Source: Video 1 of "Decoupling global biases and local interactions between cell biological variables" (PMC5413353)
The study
The authors present DeBias, a computational method that separates how far two measured variables match because of a shared external influence (global bias) from how far they match through local interaction. One of its test cases is the alignment of vimentin filaments with microtubules in cultured cells.

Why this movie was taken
It is live imaging of cells at the edge of a freshly scratched monolayer, used to follow the two filament networks over time. The cells are human hTERT-RPE-1 retinal pigment epithelial cells, genome-edited to carry mEmerald-vimentin (green, VIM) and mTagRFPt-α-tubulin (red, TUB) at endogenous levels; the Methods describe a scrambled control shRNA for live imaging. Single panel, two-colour overlay, spinning disk confocal, 1 frame per min, clock 0 to 82 min. Imaging began 30 min after scratching, so the clock probably counts from the start of imaging. The scale bar is unlabelled, probably 10 µm (from the stated 0.16 µm pixel size). The caption warns of focus drift followed by automatic correction around 44 and 46, 65 and 67, and 73 and 75 min.

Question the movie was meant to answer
Do cell shape and the arrangement of the vimentin and microtubule networks change over time at the wound edge, and if so, how?

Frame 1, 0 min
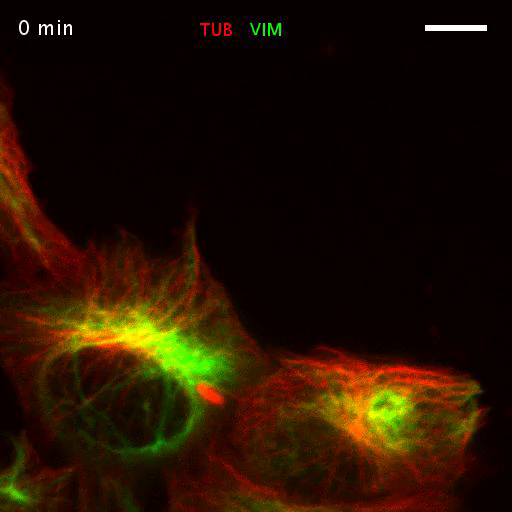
These retinal pigment epithelial cells border a fresh scratch, with open substrate ahead of them about 30 min after wounding. Microtubules are dynamic, polar polymers that typically grow outward from the centrosome. Vimentin filaments are non-polar and longer-lived; in other work, kinesin and dynein move them along microtubules, and they in turn stabilise and can template microtubules [PMC12989643]. As such cells polarise to migrate, both networks are expected to orient toward the wound. The movie asks whether cell shape and the two arrays change together; because elongation alone could align both, DeBias separates that shared bias from direct coupling.

At this point polarisation looks partial and differs between neighbours. In the left cell, vimentin cages the nucleus and is densest on its wound-facing side, overlapping tubulin there, while microtubules fan toward the free edge with sparser vimentin among them, including one narrow protrusion. In the right cell, microtubules still run largely parallel to the wound margin, and vimentin is gathered in a ring-like knot beside a tubulin-rich focus, probably the centrosome region. In both, microtubules extend closer to the edge than most vimentin. A compact tubulin-rich body lies beside the left cell's nucleus, just inside its border with the right cell. It has no visible bridge to either neighbour, so it is probably a midbody remnant kept or engulfed after a division [PMC6639393].

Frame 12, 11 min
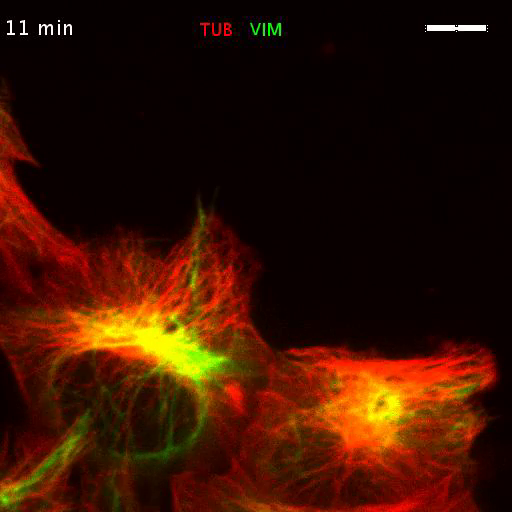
The left cell is polarising by spreading: beside its narrow protrusion a new lamella starts to bulge into the wound at about 6 to 7 min and keeps growing through 11 min, with microtubules filling it as a splayed fan. Growing plus ends probably enter the space opened by actin-driven spreading. Vimentin fills little of this lamella, but its existing strand in the protrusion brightens and reaches the protrusion's tip, level with tubulin there by 11 min. From about 6 to 10 min the tip also throws out a fine tubulin-containing thread several micrometres ahead of most vimentin, which is lost by 11 min. Vimentin can therefore reach as far as microtubules along this axis, but it does not lead them. Motor transport along microtubules could carry it, though the movie does not show that directly.

The right cell changes less: microtubules radiate around its vimentin knot, supporting a centrosome there, while those at the margin stay parallel to it and its outer corner advances slightly. Behind the left cell, a neighbour extends a process in which vimentin and microtubules run together, where narrow shape alone could align both. Tubulin brightens across all cells, so focus or display scaling may contribute; it is not evidence of net polymerisation.

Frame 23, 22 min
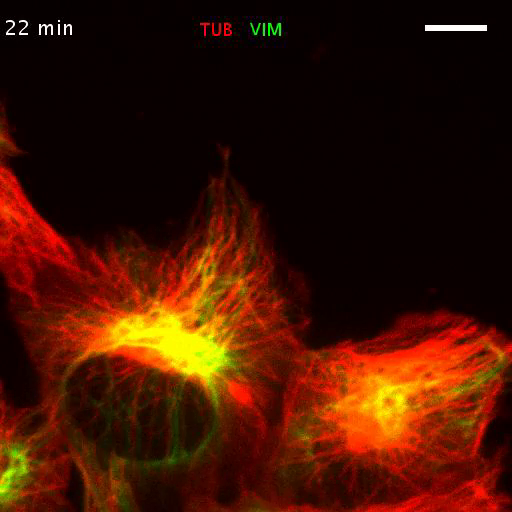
The left cell's lamella is becoming a longer, tapered protrusion, and vimentin is now moving into it. Microtubules already filled the lamella by about 11 min. From roughly 15 to 22 min vimentin threads among them, thickest at the base and faint toward the advancing tip. This lag fits filaments being carried or guided along existing microtubules, but narrowing alone could also align both networks. The cell also spreads a second, microtubule-containing lobe toward its neighbour.

The right cell has begun advancing on the wound. From about 14 min a lamella bulges past its margin, first with only hazy tubulin, perhaps unpolymerised, then with resolved microtubules by 22 min. These still run mostly parallel to the edge, so protrusion has not reoriented that array. Vimentin barely enters this lamella, yet reaches the advancing outer corner as a strand.

Behind the left cell, the neighbour's process withdraws and its straight vimentin bundle becomes a tangle, suggesting that elongation helped keep it aligned.

The compact tubulin-rich body turns sharply from one minute to the next, for example between 11 and 12 min, while staying inside the left cell. It is therefore not held in an intercellular bridge, which favours a detached midbody remnant.

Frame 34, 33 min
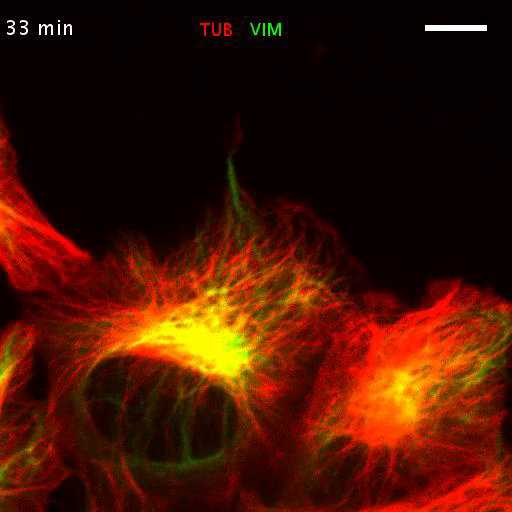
The left cell is shifting its advance from the tapered protrusion to the lobe beside it. From about 24 min that lobe bulges toward the right cell, with hazy tubulin at its rim. Microtubules then curve into it, and by 31 to 33 min vimentin thickens at its base, repeating the earlier order. The nucleus and perinuclear vimentin shift the same way, so the cell body probably follows.

The old protrusion meanwhile collapses at its sides. Its microtubule fan thins, while vimentin gathers from about 24 min into a distinct strand along its axis, brightest near 29 to 30 min. Tubulin does not vanish there: some still runs along the strand, and a hazy wisp of it sits beyond the strand's tip. The axis thus keeps a narrow bundle of both polymers, richer in vimentin. Vimentin may outlast the more dynamic microtubules, but narrowing also bundles filaments, and the frames do not separate the two.

The right cell's front advances, and its margin-parallel microtubules now splay obliquely toward the outer corner, where several vimentin strands accompany them. Here both arrays are turning toward the wound.

The presumed midbody remnant fades by 33 min, through disassembly or loss of focus.

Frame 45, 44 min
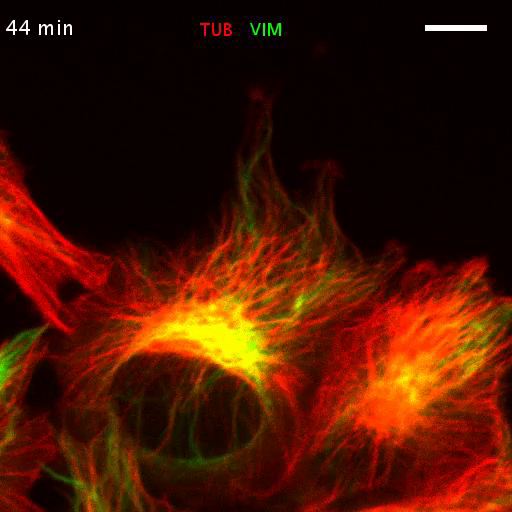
The left cell has reactivated the protrusion it seemed to be abandoning, so my earlier reading of a shift to the side lobe was premature. Until about 38 min the protrusion is a narrow strand of vimentin with some tubulin along it. From 39 to 40 min microtubules fill in beside the strand, and by 44 min the protrusion reaches beyond its 33 min length. The order differs along it. In the old part, vimentin was already there when the flanking microtubules appeared, which fits a retained track guiding them, as reported elsewhere [PMC12989643]; but tubulin never left the strand, so regrowth could also start from surviving microtubules, or follow actin-driven respreading. At the new tip, tubulin leads: hazy tubulin swells several micrometres ahead at 41 to 42 min, and vimentin follows by 44 min. The strand itself frays into thinner filaments as the protrusion widens.

The side lobe narrows into a second spike, with microtubules converging into it and fainter vimentin among them. The nucleus and its cage keep shifting toward the right cell.

In the right cell, former margin-parallel microtubules now run obliquely toward the advancing outer corner, with vimentin interleaved in parallel: both arrays align with the direction of advance, through shared polarity, direct coupling or both.

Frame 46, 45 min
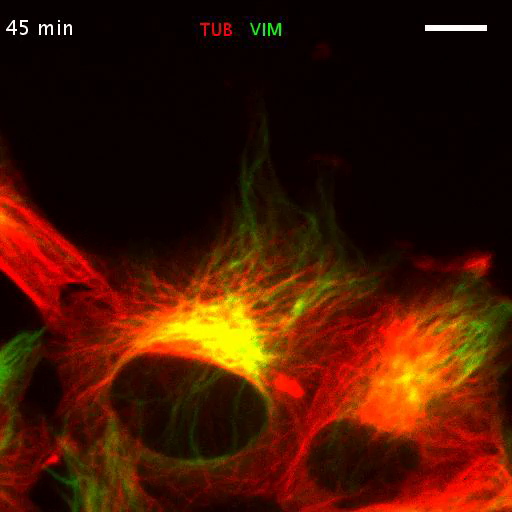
The cells have probably changed little in this minute: the abrupt difference coincides with the focus drift the caption warns of, so tubulin fading from both of the left cell's spikes is not evidence of depolymerisation. The tubulin plane probably lies higher. The right cell's nucleus now appears as a clear void where microtubules crossed at 44 min, probably beneath it, while the thin lamella's microtubules drop out and a tubulin-rich rim remains at its margin, probably a raised ruffle.

Vimentin meanwhile keeps almost exactly its 44 min arrangement, in both spikes, around the nucleus and near the right cell's outer corner. Only tubulin was displaced, so the two were probably recorded at different focal heights in this minute. The apparent separation of the networks therefore says nothing about lost coupling, nor about which network lies higher.

The compact tubulin-rich body reappears strongly, inside the left cell beside its border. If it is the same presumed midbody remnant, its earlier fading was loss of focus, not disassembly, and here it probably sits above the basal microtubules.

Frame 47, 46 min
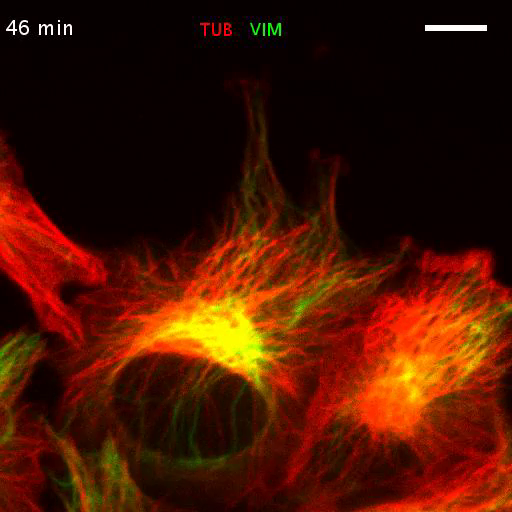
The cells have probably kept both networks intact, because refocusing restores microtubules to the left cell's two spikes within one minute and once again shows filaments crossing the right cell's nuclear region. Such a coordinated return, along the same axes, fits a lower focal plane better than regrowth and supports reading the 45 min loss as focus drift. The presumed midbody vanishes again as basal microtubules return, which also fits it lying higher.

With the basal array back, microtubules run beside vimentin in both spikes and reach their tips, where vimentin is fainter. Toward the right cell's outer corner, the two networks again interleave obliquely along the direction of advance. Their alignment therefore persists across the drift, though shared cell polarity could still explain it without direct coupling.

The right cell's tubulin-rich rim now appears as a broader, hazy band, so it may be a lamella with a ruffled edge rather than only a raised ruffle; its apparent widening cannot be counted as advance.

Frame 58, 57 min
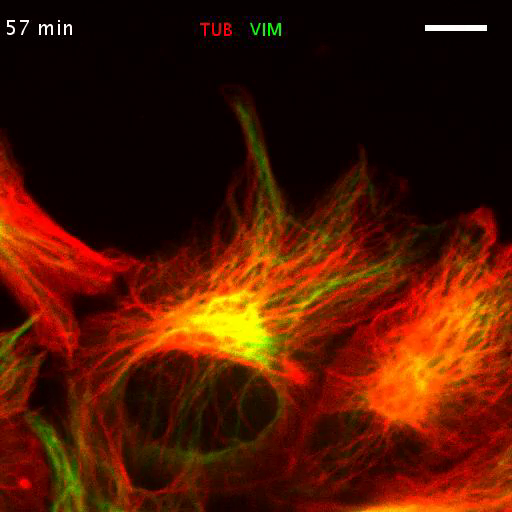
The left cell shifts spreading to its second spike while the first stalls. The first protrusion's tip stops advancing from about 47 min, yet vimentin keeps moving into it: between 46 and 57 min vimentin in its outer part more than doubles while tubulin there holds roughly steady. From about 52 min the separate vimentin filaments draw into one thick strand running almost to the tip, with microtubules still beside it. Vimentin thus fills in behind microtubules, as it did at 15 to 22 min. Carriage along the microtubules would explain it, but vimentin could also gain by bundling or sliding. Meanwhile a hazy, curved lamella swells beside the second spike from about 50 min. Microtubules fan into it by 55 to 57 min, with vimentin interleaved, so the spike becomes a broad lobe. A vimentin strand also lengthens obliquely toward the right cell's front, alongside microtubules.

The right cell's broad, tubulin-rich edge narrows as it advances, becoming a finger by 57 min. Microtubules and vimentin run parallel behind it, so shape and both arrays now change together. That shared polarity could align them without direct coupling.

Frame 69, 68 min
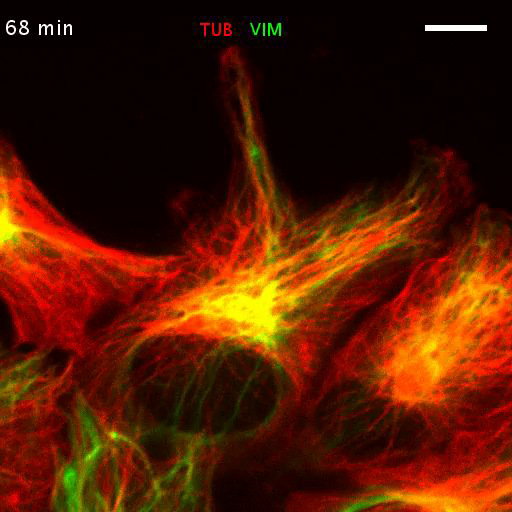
The left cell now advances along two axes at once: the first protrusion's stall at 57 min was only a pause. It re-extends from about 62 min, with hazy tubulin at the tip, and by 68 min microtubules line it to the new tip while the vimentin strand tapers off behind. Tubulin thus leads at the advancing tip, as it did at 41 to 42 min. Vimentin does the opposite of advancing: near the tip it condenses at about 60 min into a bright knot, which slides back some 3 to 4 µm by 68 min while the tip moves on. Retrograde flow, minus-end-directed transport or contraction of the strand could pull it back.

The second lobe pushes toward the right cell's front. Its splayed microtubules and oblique vimentin strand gather into one nearly parallel array, so shape and both networks polarise together, which shared shape could explain. The right cell's finger gains little, although its tubulin-rich focus shifts toward the outer corner.

The cell farther left spreads along the margin to meet the left cell, narrowing the gap.

Focus drift explains two brief losses: tubulin dims in the protrusion at 65 min, and at 66 min only vimentin drops out, returning along the same axes at 67 min. Neither is filament loss.

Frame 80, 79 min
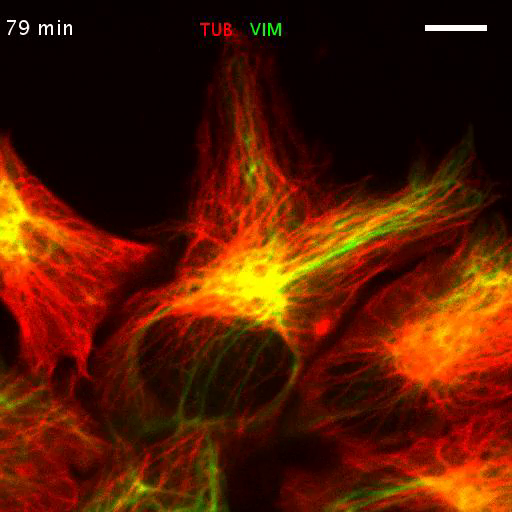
The left cell re-spreads its first protrusion into a broad lamella. Hazy tubulin swells beside its base from about 72 to 74 min, then microtubules splay through it by 77 to 79 min, almost tripling its width since 68 min. Vimentin widens far less and stays mostly axial, fraying slightly around its knot, which slides back another few micrometres. Microtubules again occupy new lamella first; the vimentin keeps the older, narrower shape. Vimentin dims in both protrusions at 75 min, during focus drift, but its axial pattern is the same before and after, so drift does not explain it.

The second lobe does the opposite: its front tapers and its vimentin draws into a straight bundle from the perinuclear cage, with strands reaching the pointed tip, where tubulin is sparse. Narrowing or tension could bundle it. One cell thus holds two different network arrangements, so local shape matters.

The neighbour farther left meets the left cell, then withdraws from about 72 min, reopening the gap, perhaps through contact inhibition.

The presumed midbody remnant is bright again and keeps turning, sharply between 73 and 74 min, while basal microtubules are sharp. It is therefore free inside the left cell and need not always lie above them.

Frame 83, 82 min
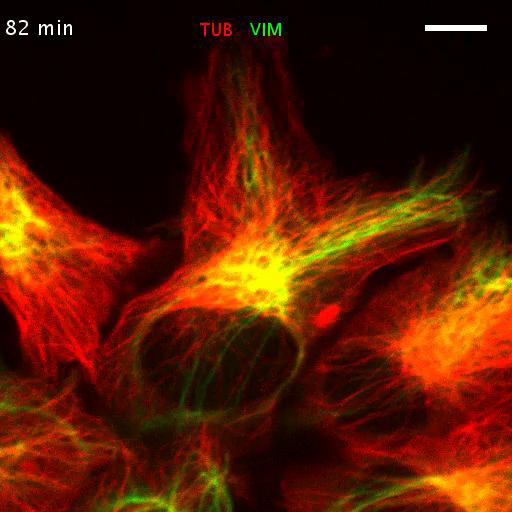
The left cell keeps widening its first protrusion. Microtubules extend along both flanks and splay further toward the tip, while vimentin stays near the axis, loosening into separate strands around the former thickening. Microtubules still fill the newest lamella first.

In the second lobe, the straight vimentin bundle holds along the base and shaft through 82 min, parallel to the microtubules. Its front end changes: strands there open into a loop, and by 82 min the loop bows around the lobe's front and locally crosses the microtubules, while the pointed tip draws back slightly. Filaments pressed against a retracting front, or slack as tension falls, could bend this way. Alignment thus holds in the elongated shaft and is lost locally where the front stops extending.

Behind the left cell, a neighbour's straight vimentin again becomes tangled. The left neighbour's front corner withdraws a little further.

Across the movie, cell shape and both networks do change, but unevenly: microtubules usually enter new lamellae first, vimentin often persists along older axes, and the two align most clearly in elongated regions. That pattern is consistent with shared polarity plus local coupling, but cannot separate them.

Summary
Retinal pigment epithelial cells at a scratch edge polarise by pairing fast-remodelling microtubules with slower-changing vimentin. At 0 min, the left cell's microtubules fan toward the wound, while many in the right cell run parallel to the margin. The left cell's new lamella starts at about 6 to 7 min and is filled by microtubules by 11 min; vimentin enters clearly at 15 to 22 min. By 33 min the protrusion has collapsed to a narrow, vimentin-rich strand that still holds some tubulin. From 39 to 40 min microtubules fill in beside that strand, and hazy tubulin leads its new tip at 41 to 42 min; a retained track could guide the regrowth, as reported elsewhere [PMC12989643], but surviving microtubules or actin-driven spreading could also explain it. The right cell's microtubules turn obliquely toward its advancing corner by 44 min. While the first protrusion stalls, vimentin in its outer part more than doubles (46 to 57 min). A second protrusion broadens at 55 to 57 min and becomes a nearly parallel two-network array by 68 min. The first re-extends from 62 min, then widens through 82 min, microtubules splaying while vimentin stays near the axis. The left cell's nucleus shifts about 15 µm, mostly toward the right cell and slightly toward the wound.

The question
Yes: cell shape and both networks change, but unevenly and reversibly. Compare 0, 33, 68 and 82 min: protrusions extend, collapse and re-spread. Microtubules usually enter new lamella first, and vimentin follows or keeps older axes. The networks align most clearly in elongated regions, such as the second lobe at 68 min and its shaft at 82 min, and diverge in the widened first protrusion at 82 min. The movie answers the descriptive question clearly for these few cells, but only partly explains how the changes arise: shared shape and direct coupling remain inseparable. Focus drift displaces mainly tubulin at 45 and 65 min and vimentin at 66 and, more mildly, 75 min, so comparing the networks in those minutes is unreliable; rising tubulin brightness does not show net polymerisation.

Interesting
1. Vimentin holds the first protrusion's axis through collapse, respreading and late widening (33, 44, 68 and 82 min), yet tubulin leads the new tip at 41 to 42 and 62 to 68 min. From 60 min a vimentin knot slides back, about 7 µm by 82 min, while the protrusion re-extends. Vimentin may store directional memory without steering the tip. Confidence is moderate to high for the pattern, low for guidance. Test: vimentin knockdown or local disruption, tracking plus ends, actin flow and regrowth direction.

2. Vimentin cables cross the left cell's nucleus throughout (0, 33, 45, 68 and 82 min), while the dense perinuclear mass stays on its wound-facing side. They may brace or help move the nucleus. Confidence is high for the pattern, low for function. Test: z-stacks with a nuclear label, then laser cutting or disruption of vimentin–nucleus linkers.

3. The compact tubulin-rich body, about 5 µm long, lies inside the left cell beside the nucleus, fades at about 30 to 44 min, and is clear again at 45 and 60 to 82 min. It turns repeatedly from minute to minute and travels with the cell, so it is not held in a bridge. It may be a retained or engulfed midbody remnant [PMC6639393]; confidence is moderate to low, because another tubulin-rich inclusion would look the same. Test: label midbody proteins such as MKLP1 and membrane, with z-stacks and division history.

